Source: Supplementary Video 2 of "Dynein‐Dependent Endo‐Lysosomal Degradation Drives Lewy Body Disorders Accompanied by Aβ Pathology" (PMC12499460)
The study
The authors culture mouse primary hippocampal neurons beneath membrane inserts carrying hippocampal brain slices from 9-month-old wild-type or 5xFAD mice (an Alzheimer's model with abundant Aβ plaques). Neurons and slices share medium. They test how this environment affects the handling of α-synuclein fibrils and the organelles that carry them.

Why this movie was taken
It is the 5xFAD co-culture condition; a companion movie shows the wild-type one. Live neurons express CD63-pHluorin. CD63 labels multivesicular bodies (MVBs); pHluorin is a pH-sensitive GFP, dim in acidic compartments and brighter at neutral pH, for example when an MVB opens to the outside medium. Single greyscale panel; brighter means more pHluorin signal. Neurons were imaged at about 8-10 days in vitro. The printed clock runs from 00:00 to 04:05, apparently min:s, over 50 frames (about 5 s apart if evenly spaced). No scale is given; it is not stated whether fibrils were added here. The text does not identify individual structures in the frames.

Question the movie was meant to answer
Does the CD63-pHluorin signal change over time in these neurons, and if so where, how abruptly and for how long?

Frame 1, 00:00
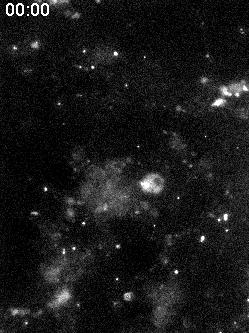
These hippocampal neurons are reporting which of their CD63 pools sit near neutral pH. CD63 is a tetraspanin that cycles between the plasma membrane, multivesicular bodies and lysosomes. In the usual CD63-pHluorin design the pHluorin faces the organelle lumen, so proton pumping by the V-ATPase keeps healthy MVBs dim. When an MVB fuses with the plasma membrane, its lumen meets the medium and the signal should jump within a frame or so, then fade as CD63 spreads, is re-internalised and reacidified, or exosomes drift off; exosomes that stay attached would keep it bright. Failed acidification or a leaky membrane could also brighten an organelle without any release. The movie asks whether neurons sharing medium with plaque-bearing 5xFAD slices show such events.

At the start, scattered sharp puncta already shine against a largely dark field, so some CD63 is already exposed or in weakly acidic compartments, while the acidic MVB pool is probably mostly hidden. Broad hazy patches are probably surface or biosynthetic CD63 in cell bodies and thicker processes, partly out of focus. A large rounded body with a dimmer interior zone and a smaller ring-like one could be swollen compartments, membrane blebs or debris. One frame cannot separate recent fusion from long-standing signal; only abrupt changes from this baseline will.

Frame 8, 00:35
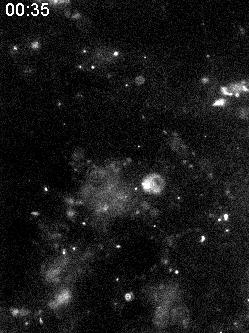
Most of the exposed CD63 is steady: the sharp puncta and the hazy patches keep their places and much of their brightness for 35 s, so these pools look like standing near-neutral CD63 rather than the fading tail of recent fusions.

Against them, a few CD63-positive particles come and go. Beside the lower hazy process, a sharp spot holds its place at 00:00–00:05, sits elsewhere at 00:10–00:15, has shifted again by 00:20 and is gone by 00:25. Another shines as a spot at 00:20, is a pale ring at 00:25 and a pale disc beside its earlier place at 00:35. A faint ring beside the large rounded body at 00:10 is followed there by a spot that changes position from 00:25. An MVB opening to the medium should brighten in place, then fade or stay lit. Wandering and spot-to-ring changes, which defocus can produce, fit better with particles drifting through the focal plane, probably released vesicles or membrane debris. A separate flash at 00:05 lasts one frame and remains ambiguous, since fusion could look similar at this frame rate. No clear, sustained fusion event is visible yet. The smaller ring-like body may likewise owe its ring to defocus.

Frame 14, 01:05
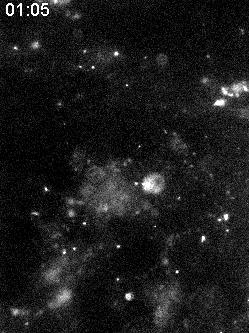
The clearest event here is probably a free CD63-positive particle crossing the focal plane rather than an MVB opening. Beside the hazy patch near the small ring-like body, a pale disc at 00:35 tightens into a compact spot at 00:45, becomes a bright disc at 00:50, then widens and pales while moving away, nearly gone by 01:05. Its later half resembles fusion followed by CD63 spreading, but the defocused disc beforehand and its displacement favour drift. The earlier ring-to-disc particle follows suit, sharpening briefly at 00:40 before fading. Such bodies could be shed vesicles or membrane fragments in the medium, and their neuronal or debris origin remains unknown.

The spot beside the large rounded body meets its margin at 00:40, blurs to a faint disc at 00:45 and 00:55, and is sharp again at 00:50 and from 01:00, all within a small area, so it may be tethered there. The small ring-like body now looks more filled: its centre brightens while its total signal stays level, which points to a focal shift rather than to more neutral CD63. The remaining puncta and haze change little, with still no convincing fusion in place.

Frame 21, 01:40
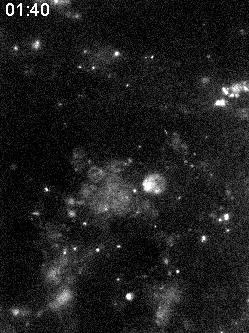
Free CD63-positive particles probably still account for most of the abrupt change. Above the large rounded body, a pale disc present at 01:05 widens by 01:10. A sharp spot shines nearby at 01:15, followed by a displaced ring at 01:20, a compact disc at 01:25, two spots at 01:30 and almost nothing at 01:35. One particle or several could be moving in and out of focus; MVBs opening in place should not wander like this. By 01:40 a small new punctum sits beside a steady one there.

The best fusion candidate is a sharp spot that appears at 01:40 between standing puncta along the lower hazy process. A diffuse patch lies a short distance away at 01:35, so a particle coming into focus is at least as likely; only persistence in place would favour fusion. A flash at the edge of that process lasts a single frame, at 01:10, and stays ambiguous.

The spot beside the large rounded body holds still through 01:15, shifts, fades by 01:30 and reappears at 01:40 in the same small zone, so confinement there remains likely.

The standing pools keep their places, but not all look the same. A ring at the edge of the central haze is becoming distinct, a rounded patch in the bright cluster at the field edge grows brighter, and the small ring-like body is now compact and filled. All three change gradually, unlike fusion; a slow focal shift would do this.

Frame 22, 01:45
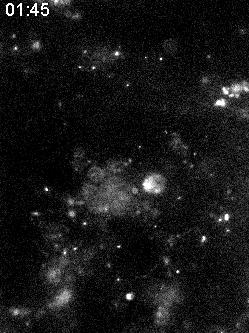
The 01:40 fusion candidate fails the persistence test: its CD63-pHluorin spot along the lower hazy process is gone within one frame, while neighbouring puncta remain. A dim spot now lies some distance below it and a fainter patch lies closer by. A free CD63-positive particle that moved or left focus is therefore the likelier reading. An MVB that fused and lost its CD63 within 5 s cannot be excluded, but in other work CD63-pHluorin fusion signals last far longer, about 107 s on average in one study (PMC5839777), and decay slowly in hippocampal neurons (PMC7080514).

The spot beside the large rounded body stays in place but turns from a sharp point into a wider, paler disc. CD63 spreading into the plasma membrane after fusion could do this, but its earlier fading and shifting favour defocus.

Above the rounded body, the brighter of two close puncta has apparently moved away from its partner, and a pale disc has appeared nearby, again suggesting mobile particles. A small spot also appears near the upper-left steady puncta; its origin is open. The standing pools remain unchanged.

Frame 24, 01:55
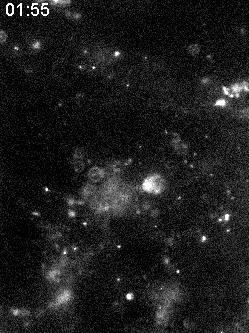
Free CD63-positive particles again account for the clearest changes, and no convincing MVB fusion appears. Above the rounded body, the broad pale disc seen at 01:45 is probably the particle that forms a compact, bright ring some distance along at 01:50, then a wider, paler disc farther the same way at 01:55. Fusion would brighten in place and then spread; a particle displaced in every frame, sharpening and blurring on the way, is better explained by drift through the focal plane.

The brighter of the two puncta there is gone by 01:50, when another pale disc shows briefly lower down. Near the upper-left puncta, a bright disc at 01:50 is replaced by a paler ring at the field edge at 01:55, possibly one moving particle.

The disc beside the rounded body contracts to a spot by 01:50, then nearly vanishes. That reversal argues against the CD63 spreading considered at 01:45. Most standing pools hold steady, suggesting no broad shift in acidification.

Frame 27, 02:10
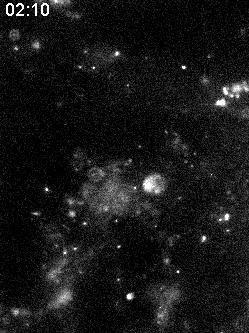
A free CD63-positive particle again explains the brightest newcomer better than an MVB opening. Above the rounded body, the pale disc of 01:55 is followed at 02:00 by two separate rings, at 02:05 by one bright disc, and at 02:10 by a compact, very bright spot, displaced from it. Seen alone, that last spot could pass for fusion, but CD63 released into the plasma membrane should spread outward, whereas this signal tightens while moving, as a particle coming into focus would. The two rings show that at least two particles are present, so which one became the spot is uncertain.

A pale ring returns beside the upper-left puncta at 02:10, and the spot beside the rounded body reappears at 02:05, then shifts slightly away. A small sharp spot new below the central haze at 02:10 is the fresh fusion candidate; it needs to persist in place. The standing CD63 pools otherwise hold, so near-neutral exposure there remains stable.

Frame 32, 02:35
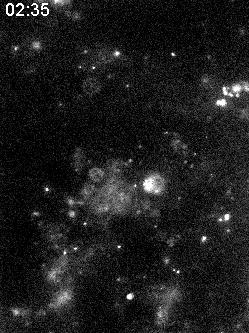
Free CD63-positive particles still drive nearly all the abrupt change, and another fusion candidate fails: the sharp spot below the central haze is displaced by 02:15 and gone by 02:20. The very bright spot above the rounded body has vanished by 02:15. Spots return nearby at 02:25 and, displaced, at 02:35, with a dim disc between them at 02:30, probably one or more particles crossing focus. A bright, elongated spot flares in the lower hazy process at 02:25; a weaker one lies elsewhere at 02:30 and nothing remains by 02:35, so it too looks mobile.

Near the upper-left puncta, a ring shifts in every frame, brightening and paling, and is gone by 02:35. Below the upper haze, a very faint, broad patch at 02:25 tightens into a pale disc that then shifts slightly. CD63 released by fusion should spread instead, so this is probably a particle approaching focus.

The spot beside the rounded body brightens and meets its margin at 02:25–02:30, then retreats and dims, so loose tethering remains possible. A companion beside a steady lower-right punctum, seen there on and off since about 00:20, is sharp at 02:20, 02:25 and 02:35 in slightly different places; it probably stays loosely confined too. In the bright field-edge cluster a small bead brightens at 02:30 and stays lit, but the cluster's total signal does not rise, so a bead shifting position fits better than fusion.

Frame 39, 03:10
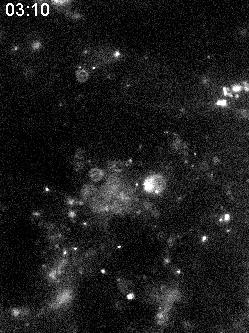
Free CD63-positive particles remain the main source of abrupt change, and the prediction that a fusion should spread from a fixed point again goes unmet. Below the upper haze, the pale disc from the last note tightens by 02:45, is broad again at 02:50, contracts into a small bright disc at 03:05 and widens into a displaced ring by 03:10. This repeated, reversible blurring with displacement fits a particle bobbing through focus. Above the rounded body, a sharp spot takes a new place at 02:40, 02:45 and 02:50, is lost at 02:55, shines farther off at 03:00 and is gone by 03:05, as a freely diffusing particle leaving and re-entering focus might.

The spot beside the rounded body meets or overlaps its edge at 02:50, then lies apart again, still nearby; this favours loose tethering without proving a physical link. The companion of the lower-right punctum lies between that punctum and the next one at 03:05 and is not separately visible at 03:10.

A sharp spot new at 03:10, between the central haze and the brightest lower punctum, is the next fusion candidate, untested for persistence. That brightest punctum is the former small ring-like body, now compact and becoming two-lobed, while the ring at the edge of the central haze is clearer still. Both changes are gradual, as a slow focal shift would give; the other standing pools keep their places.

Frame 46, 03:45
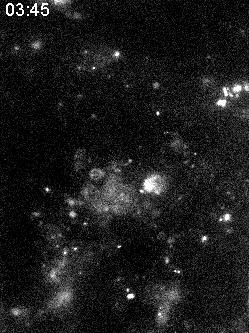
Drifting CD63-positive particles still explain most of the change, and the 03:10 fusion candidate fails: its spot is gone by 03:15. The ring below the upper haze widens and pales through 03:20 and is lost by 03:25. CD63 spreading could mimic this ending, but its earlier reversible blurring favours a particle leaving focus. Above the rounded body, a broad pale disc at 03:35 shrinks to a dim spot by 03:40. The very bright spot at 03:45 lies close to it and is probably the same particle; it is so far only one frame old. Near the small two-lobed body, a separate pale disc at 03:40 is followed at 03:45 by a sharp companion spot beside that body, perhaps one particle coming into focus.

The spot beside the rounded body is again at its margin from 03:15, shifts along it, fades by 03:35 and returns there at 03:40–03:45. Renewed contact after earlier separations strengthens loose tethering.

Between two steady lower-right puncta, the companion spot reappears at 03:20 and keeps changing place, now nearer one punctum, now between them, sometimes blurred. A vesicle in a thin neurite could move like this, but its repeated returns over minutes favour a tethered particle. Standing near-neutral pools keep their places.

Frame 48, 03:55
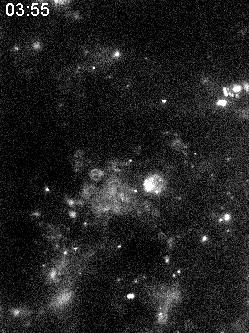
The CD63-positive particle above the rounded body now shows, more clearly than before, that it is mobile rather than an MVB opening at a fixed site. Its very bright spot stays compact but jumps sideways by 03:50, then back and upward by 03:55. Released CD63 would spread and dim from one place, so free diffusion near focus fits best, assuming it is the same particle. The smaller disc seen nearby at 03:45 is gone by 03:50.

The spot at the rounded body's margin separates by 03:50 and holds that nearby position at 03:55, so contact is reversible; a loose tether or repeated chance encounters could explain it.

The lower-right companion steps away from its steady neighbour, then partly returns. This reversal weakens steady one-way transport, though bidirectional transport or a tether remains possible. The brightest lower punctum's companion shifts at 03:50 and is missing by 03:55, when a faint spot lies farther off the same way, possibly the same particle. Standing near-neutral pools hold steady.

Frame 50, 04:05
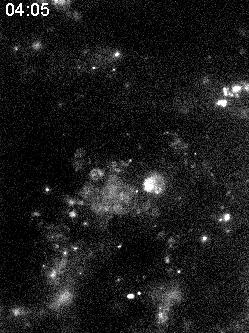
The movie ends without a convincing MVB fusion: mobile CD63-positive particles still drive the abrupt change, and the standing near-neutral pools keep their places. Above the rounded body, the very bright spot is gone by 04:00, when a broad, faint patch lies nearby, and a smaller faint patch lies displaced at 04:05. Spreading CD63 could explain the first step, but the later tightening and the spot's earlier jumps favour a particle leaving focus.

The spot beside the rounded body brightens and shifts slightly, then returns and dims, consistent with loose tethering. The brightest lower punctum regains a sharp companion at 04:05 after a spot lay farther off at 04:00, again suggesting a mobile particle. The lower-right companion is no longer separate, perhaps having overlapped its brighter neighbour at 04:00.

A spot appears under the upper haze at 04:00 and another, displaced, at 04:05, too late to test persistence. A fusion briefer than 5 s could still escape this sampling, though CD63-pHluorin signals after fusion usually outlast it many times over (PMC5839777), so typical events in focus should have been visible. Any 5xFAD effect needs comparison with the wild-type condition.

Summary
CD63-pHluorin reports where CD63 sits near neutral pH. V-ATPase acidification should keep most MVBs dim, and an MVB opening to the medium should brighten abruptly in place. From 00:00 these neurons already show a standing exposed pool of puncta, hazy patches and a large rounded body, and most of it is still in place at 04:05.

The pool changes slowly in both directions. Many sharp puncta dim, some to about half. Meanwhile a ring at the edge of the central haze and a rounded patch in the bright field-edge cluster become distinct, and a small ring-like body turns compact, then two-lobed. That body's peak rises while its total signal stays roughly level, and the cluster's total does too, so slow focal drift is the likeliest cause; bleaching may add to the dimming.

The fast changes come mainly from CD63-positive particles that turn from spots to discs or rings and back while moving, as at 00:35–01:05, 02:00–02:10, 02:25–03:20 and 03:45–04:05. They are probably particles in the medium crossing focus. Two others stay confined: one beside the rounded body, meeting its margin from 00:40 on, and one beside a lower-right punctum, on and off from about 00:20. The in-place fusion candidates at 01:40, 02:10 and 03:10 each lasted one frame.

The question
The movie answers partly. The signal does change, locally and abruptly. Away from the two confined particles, bright sharp spots usually hold one place for a single 5 s frame, two at most. Some particles remain recognisable for tens of seconds while moving, notably below the upper haze. Changes cluster above the rounded body, beside it, near the upper-left puncta and along the lower haze. The picture brightens slightly, but its grain grows in step, so the display was probably rescaled and slow overall changes in pH cannot be judged.

No sequence convincingly shows fusion in place. In other work CD63-pHluorin stays lit for about 107 s on average after fusion (PMC5839777), and in hippocampal neurons events decay slowly and are rare without stimulation (PMC7080514), so the one-frame spots fit fusion poorly. Brief or out-of-focus fusions cannot be excluded.

The wild-type companion also has brief, moving signals, but nearly all recur at a few fixed places (126 of 136 detections). Here 124 of 207 lie elsewhere, and standing puncta change more. With one field each and different brightness and focus, this suggests more free particles in this field, not more fusion, and cannot establish a 5xFAD effect.

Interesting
First, the mobile particles may be CD63-bearing vesicles or membrane fragments, shed by neurons or debris. I am fairly confident that they move, but unsure of their origin. Exchanging the medium, faster z-stacks, and imaging collected medium for CD63-pHluorin would test this.

Second, the spot near the rounded body stays within roughly half that body's diameter for nearly four minutes, with repeated, reversible contact. Free particles nearby are soon lost. A membrane tether or repeated capture could explain this; confidence is moderate. Fast tracking with a membrane dye could reveal a tether.

Third, the rounded body and the ring in the central haze could be swollen, poorly acidified endolysosomes, or surface blebs; confidence is low, because focus changes their look. An impermeant acidic buffer would quench surface CD63 but spare closed compartments; NH4Cl would brighten acidic ones. Adding a pH-insensitive CD63 tag would separate pH from focus changes.

